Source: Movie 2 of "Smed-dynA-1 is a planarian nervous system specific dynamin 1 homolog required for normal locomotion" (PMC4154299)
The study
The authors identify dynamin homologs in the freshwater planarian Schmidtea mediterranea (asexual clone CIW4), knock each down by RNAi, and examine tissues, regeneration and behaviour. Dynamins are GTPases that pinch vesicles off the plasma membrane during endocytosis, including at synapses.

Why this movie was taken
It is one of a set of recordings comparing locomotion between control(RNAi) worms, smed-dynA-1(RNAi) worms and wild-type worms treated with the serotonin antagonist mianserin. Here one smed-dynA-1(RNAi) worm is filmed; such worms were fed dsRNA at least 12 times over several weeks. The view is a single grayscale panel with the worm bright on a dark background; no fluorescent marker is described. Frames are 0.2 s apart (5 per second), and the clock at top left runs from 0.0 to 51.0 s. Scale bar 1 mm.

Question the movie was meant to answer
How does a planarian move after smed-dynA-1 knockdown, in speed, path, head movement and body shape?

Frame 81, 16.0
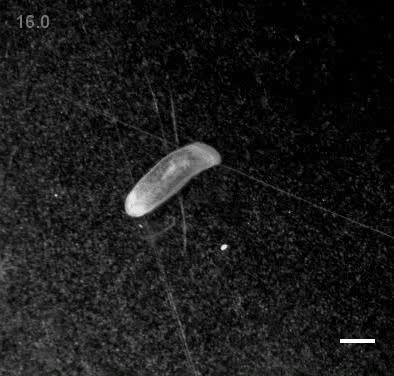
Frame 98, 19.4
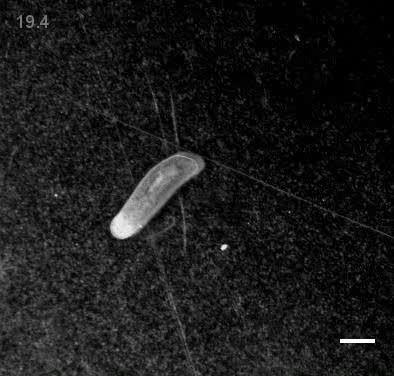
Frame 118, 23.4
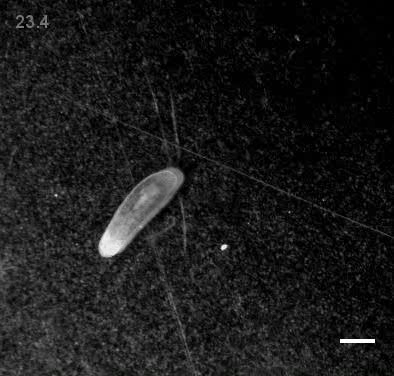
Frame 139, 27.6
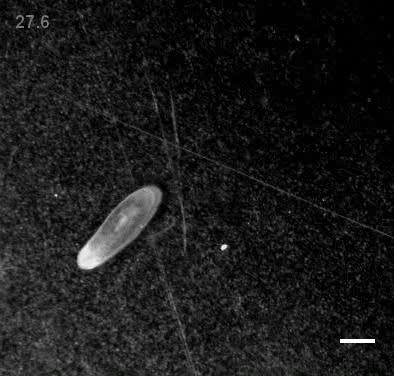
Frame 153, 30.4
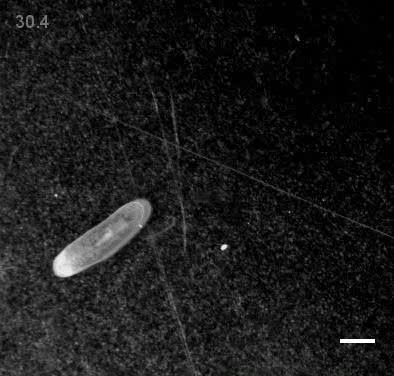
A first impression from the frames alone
Hybrid gait: a regular reach-and-pull muscle cycle laid over a trunk that never stops. Frames: from 16.0 s the head and tail take turns leading. Tail pulls start about every 4-5 s (near 16, 20, 25, 29.5, 34.6 and 39.6 s). Body length changes by only about 5-8% (for example, longer at 24.6 s, shorter at 26.2 s), while the trunk keeps advancing at roughly 0.2 mm/s. Travel per cycle is several times the length change. Knowledge: planarian gliding (cilia) and inching (muscle) are usually described as alternative gaits, and the authors count this worm as cilia-driven. Inference: both may run at once, as if weak ciliary thrust recruits the muscle gait without switching cilia off. A contraction wave travelling through the trunk could also smooth its motion.

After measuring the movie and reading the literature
"Gliding" worm shows head-to-tail waves of motion
One flatworm with a nerve-cell dynamin gene knocked down, captioned as an example of cilia-driven gliding, speeds up and slows down in a wave that ran from head to tail in five of five cycles; its trunk never quite stopped, and the movie cannot say whether cilia supply the remaining drift.

Untested first: nothing in this movie separates muscle from cilia. That needs cilia imaging or a block of contraction.

Planarians normally glide on ventral cilia with constant body shape and use muscle when cilia fail. This dynA-1(RNAi) worm is captioned cilia-driven. The reader saw head and tail taking turns over a steadily moving trunk, and proposed that cilia and muscle act together.

The rhythm is real: five length peaks about 4.8 s apart, each changing length by about 0.2 mm while the worm travels 3 to 6 times as far. But the trunk is not steady. Texture tracked at eight points along the body swings between roughly 0.08 and 0.32 mm/s. In 5 of 5 cycles the tail-side speed peak follows the head-side peak, by 1.0-2.0 s; correlation is 0.70 at a 1.6 s lag, 0.01 at zero lag, null 95th percentile 0.60. Local strain reaches 19-24%. Whole-body length hides much of this because one part stretches while another shortens. One of five windows is nearly synchronous.

In the other movies the wave is clear in the musculature-driven dynA-1 worm, with only three strong cycles. The mianserin worm is suggestive but fails the null, and tracking there is noisy. Control gliding shows neither a length cycle nor a lag above its null.

Is there also ciliary drift? The floor is 39-51% of mean speed, with brief near-stops around 15.5 s. An ideal anchored wave would give a travel-to-length ratio of 1.7; four clean cycles gave 3.4-3.7. That leaves room for cilia, but the worm labelled musculature-driven has a similar floor, and dorsal tracking cannot see the sole. The hybrid is allowed, not shown.

Frequency, elongation and symmetry fall within one standard deviation of published S. mediterranea peristalsis, though elongation is at the low end and the derived stride speed is below the published range. Calling the wave muscular is therefore inference, at about 0.65.

The source paper already describes a mix of both kinds of propulsion, and its text cites Movie 2 as muscular wiggling, against its own supplement and Fig. 6 legend. Peristalsis with weak cilia is known. What is left as new is small: in one worm shown as the cilia-driven example, five cycles of head-to-tail motion that the paper does not report.

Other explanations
A. Hybrid: wave plus persistent ciliary thrust (0.25-0.3, can coexist with peristalsis). For: floor ~40-50% of mean and travel twice the anchored prediction. Against: the worm captioned musculature-driven has the same floor, 0.40 to 0.44-0.60, so the floor is not specific to this movie. The mianserin floor is lower (0.20; -0.05 to 0.35) but too noisy to use. Cilia were not imaged.
B. Whole-body two-anchor inching as the reader drew it (0.05). Against: positive lag in 5 of 5 cycles and 19-24% local strain.
C. Synchronous pulsing of thrust, ciliary or other (0.08). For: one nearly synchronous window. Against: the other four windows have zero-lag r from -0.59 to -0.03.
D. Head lifting or projection only (0.03). Against: trunk and tail pulse with a lag.
E. Codec or segmentation artefact (0.03). Against: checks.
F. Dorsal tissue shearing over an anchored sole, making the floor look non-zero (0.2, untested; concerns the floor, not the wave).

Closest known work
Nearest opened: PMC6894859, which names peristalsis as the muscle-based oscillatory gait when cilia beating is disrupted and gives S. mediterranea values. Same: frequency and symmetry. Differs: no dynamin; parameters from whole-body length only. Left as new here: the within-body head-to-tail timing, in one worm shown as the cilia-driven example.
PMC4154299 (source, opened): mix of gaits, no wave.
PMC10002865 (opened in part): WDR92 knockdown gives peristaltic contractions with reduced, uncoordinated cilia beat; no kinematics in that passage.
PMC4799839 (opened in part): animals without ciliary assembly use only slow inchworming.
PMC2947478 could not be opened, a lead only; it may already describe such waves. Currie and Pearson 2013 (mianserin) was not found in the open collection.

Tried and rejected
Whole-body length as the measure of muscle stroke: wave phases cancel. Width kymograph: dirt and scratches at the edge leave similar slanted streaks. Length step near 36.6-37 s: midline-tip jump, so the cycle at 36.2-37.8 s in a check is false and its 0.243 Hz and mean elongation 0.065 are affected. Early s4 (0-11 s): fit R2 0.43 and tracking failure near the head; not used for the fit. Mianserin (s5): negative speeds down to about -1 mm/s are tracking errors; its lag fails the null, and the wave fit in a check (R2 0.49) is therefore not counted. Control 1.75 s fit: amplitude at most 0.07 mm/s on 1.1 mm/s, lag below null. My earlier count of 2 of 3 movies is withdrawn in favour of 1 clear and 1 suggestive.

